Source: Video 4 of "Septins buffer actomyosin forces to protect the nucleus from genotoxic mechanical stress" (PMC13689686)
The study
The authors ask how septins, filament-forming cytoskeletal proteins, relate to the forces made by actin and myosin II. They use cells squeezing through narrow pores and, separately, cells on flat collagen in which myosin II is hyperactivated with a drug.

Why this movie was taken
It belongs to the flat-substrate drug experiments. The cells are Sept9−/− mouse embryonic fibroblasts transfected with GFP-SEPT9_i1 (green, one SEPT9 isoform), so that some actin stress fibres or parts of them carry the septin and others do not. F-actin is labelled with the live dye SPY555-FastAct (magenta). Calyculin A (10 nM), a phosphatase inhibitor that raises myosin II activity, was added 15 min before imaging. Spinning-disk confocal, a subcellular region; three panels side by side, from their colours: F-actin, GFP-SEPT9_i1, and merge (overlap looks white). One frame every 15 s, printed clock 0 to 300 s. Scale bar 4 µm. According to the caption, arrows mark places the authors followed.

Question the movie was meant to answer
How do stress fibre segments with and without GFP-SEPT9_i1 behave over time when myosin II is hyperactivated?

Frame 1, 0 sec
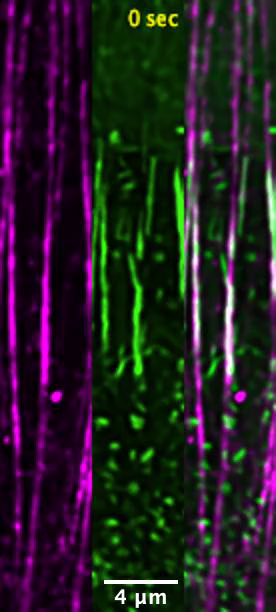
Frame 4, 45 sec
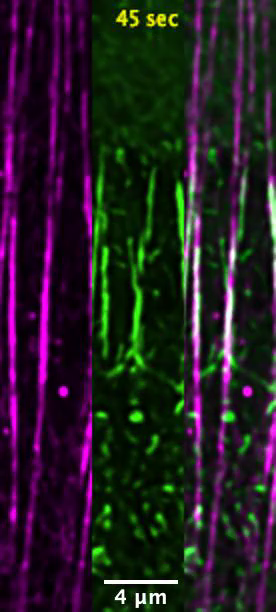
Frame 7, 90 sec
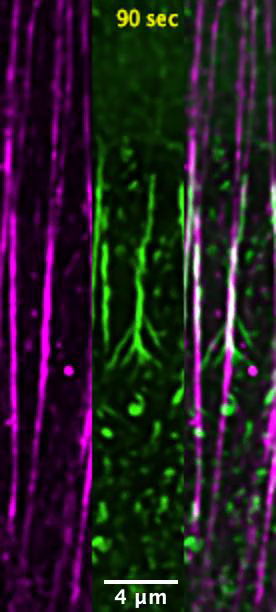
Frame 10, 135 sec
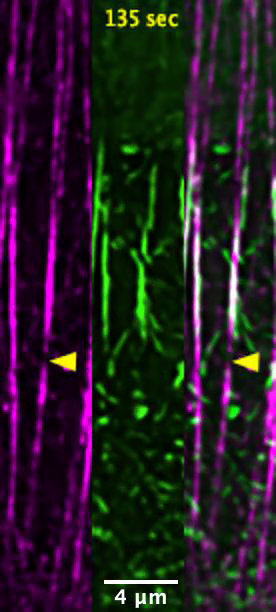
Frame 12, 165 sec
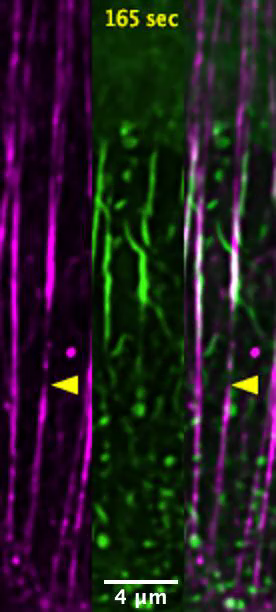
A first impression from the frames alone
The septin coat frays and withdraws before the thick actin it covered fails. Seen: the compact coat end opens into a fork and draws back about 1.5 µm by 120 s, while the thick actin keeps its original end and stays continuous. Actin in the uncovered stretch then drops sharply between 120 and 135 s, and the gap runs away at 180 s. The thick bundle therefore outlasts its coat for tens of seconds, then fails next to the surviving coat. Inference: septin may hold crosslinks or filaments together, so that uncoating starts a delayed failure. The caption's coated/bare comparison does not cover a segment that changes class during the movie. A shared strain could also cause both losses.

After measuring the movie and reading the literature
Septin coat peels off before actin cable snaps
In one over-contracting cell, the septin sheath at the end of a thick actin cable splays sideways and draws back by about 2 µm, and up to about a minute later the cable gives way in the stretch it has just left bare; a neighbouring cable shows a weaker, not independent, version.

Cause is untested: nothing here removes septin, measures tension or repeats the event independently. What follows is one complete break and one partial one, in the two scoreable fibres of one cell.

Under calyculin A the central stress fibre carries a septin coat whose lower end almost matches that of a thick actin segment. Over two minutes they separate. The compact coat end withdraws about 1.9 µm while the actin end stays nearly in place, exposing 2.2-2.8 µm of thick bundle. On-axis septin falls to a third while flank signal holds and actin-poor arms spread sideways; total local septin falls about 30%. So the coat splays and is partly lost. An arm is already present at time zero.

The actin then fails in the exposed strip. Septin half-loss travels from 66 s at row 370 to 118 s at row 342; actin in rows 342-366 collapses together at 125-129 s. Across 24 measurement settings the median lag is 25-47 s, longer than one frame in 5 to 8 of 8 rows, and unresolved at the upper edge. Release is complete at 180 s.

Several measurements qualify this. The strip's actin, relative to the coated segment, declines from the start: 1.19 to 1.05 at 60 s and 0.74 at 120 s in a wide band. Mild thinning therefore overlaps uncoating, and only the sharp collapse follows it. A septin-poor gap higher on the same fibre did not break and gained actin. The longest-bare rows outlast the middle of the strip. Cortical septin dots drift the same way as the coat end, though less far.

On the left fibre, septin at rows 344-350 more than halves while actin is still strong; actin drops at 180 s. Its gap includes nearly bare actin and opens as the central fibre releases, so load transfer may explain it. The right fibre leaves the panel.

The first reader's observation is right, except that the fork predates the movie and the bundle thins. I favour boundary strain that strips septin and starts to thin actin together, then breaks it; a contribution from lost septin crosslinks remains possible.

The source paper reports the boundary break and preferential severing of septin-free segments, not coat withdrawal in the passages read, and has no class for newly uncovered actin. Fig. 3F was not viewable; both supplements are blots. Known strain sites thin before rupture and recruit repair proteins; septins curl when actin is disrupted. The next step is to score coat end and actin across the authors' 45 events, then cut or remove septin acutely.

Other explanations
1. Septin loss causes the failure by removing crosslinks (about 20%). For: order and place. Against: lag varies from near 0 to about 70 s by row; actin thinning already overlaps uncoating; rows 374-378, bare longest, outlast the middle of the strip; a septin-poor gap higher in the same coat (septin 35-52, actin 111-125 at 0-30 s) did not break and its actin rose to 180 by 120 s.
2. Independent septin remodelling, by altered phosphorylation or cortical flow, with the boundary breaking anyway (about 15%). For: septin dots below drift upward about 21 px (1.1 µm) in 120 s, the same way as the coat end. Against: the coat end moves 35 px, and the left arm tip looks anchored near y 365-372 while the junction rises (by eye). Phosphorylation is untested.
3. Chance coincidence of a fluctuating coat end and a break (about 10%); one complete event cannot exclude it.
4. Imaging artefact (about 5%): a stable panel, sharp neighbouring septin and bright actin during septin loss argue against it.
For the left fibre only: load transfer, since its gap opens at 180 s, the same frame as final release of the central fibre; it is not an independent repeat.

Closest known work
Nearest opened: the source, PMC13689686 (same experiment and boundary break); left as new is the uncoating sequence before the break. PMC3749209 (opened): stress-fibre strain sites thin and lengthen over 2-5 µm and can fail catastrophically; same local thinning before rupture, but the proteins followed arrive (zyxin, paxillin) and no septin passage was seen. PMC535351 (opened): septin-2 forms curls and rings when actin is disrupted or dynamic; same coupling, no fibre rupture followed. PMC13174562 (opened): phosphorylation shifts SEPT9 between actin and microtubules; a possible alternative cause, no rupture. PMC11118565 (opened): zyxin bridges in vitro; no septin passage found. PMC11077590, PMC10009165, PMC7480113: search openings only, not opened; septins support stress fibres, migration or contractility.

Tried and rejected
A fixed uncoating-to-failure delay: rejected by row timing. "Actin unchanged while bare": rejected, it thins from the start of the movie. Septin absence as sufficient for failure: rejected by the upper gap. Right fibre as a third case: unusable, leaves the panel. Upper coat edges: threshold tracking jumped between segments and gave no usable count. Whole-panel actin registration and texture correlation: unreliable. Ratio to distal bare actin: too noisy (2.4-10.7). Failed scripts: checks. Ten searches found no septin loss before stress-fibre rupture, limited to open titles and abstracts.

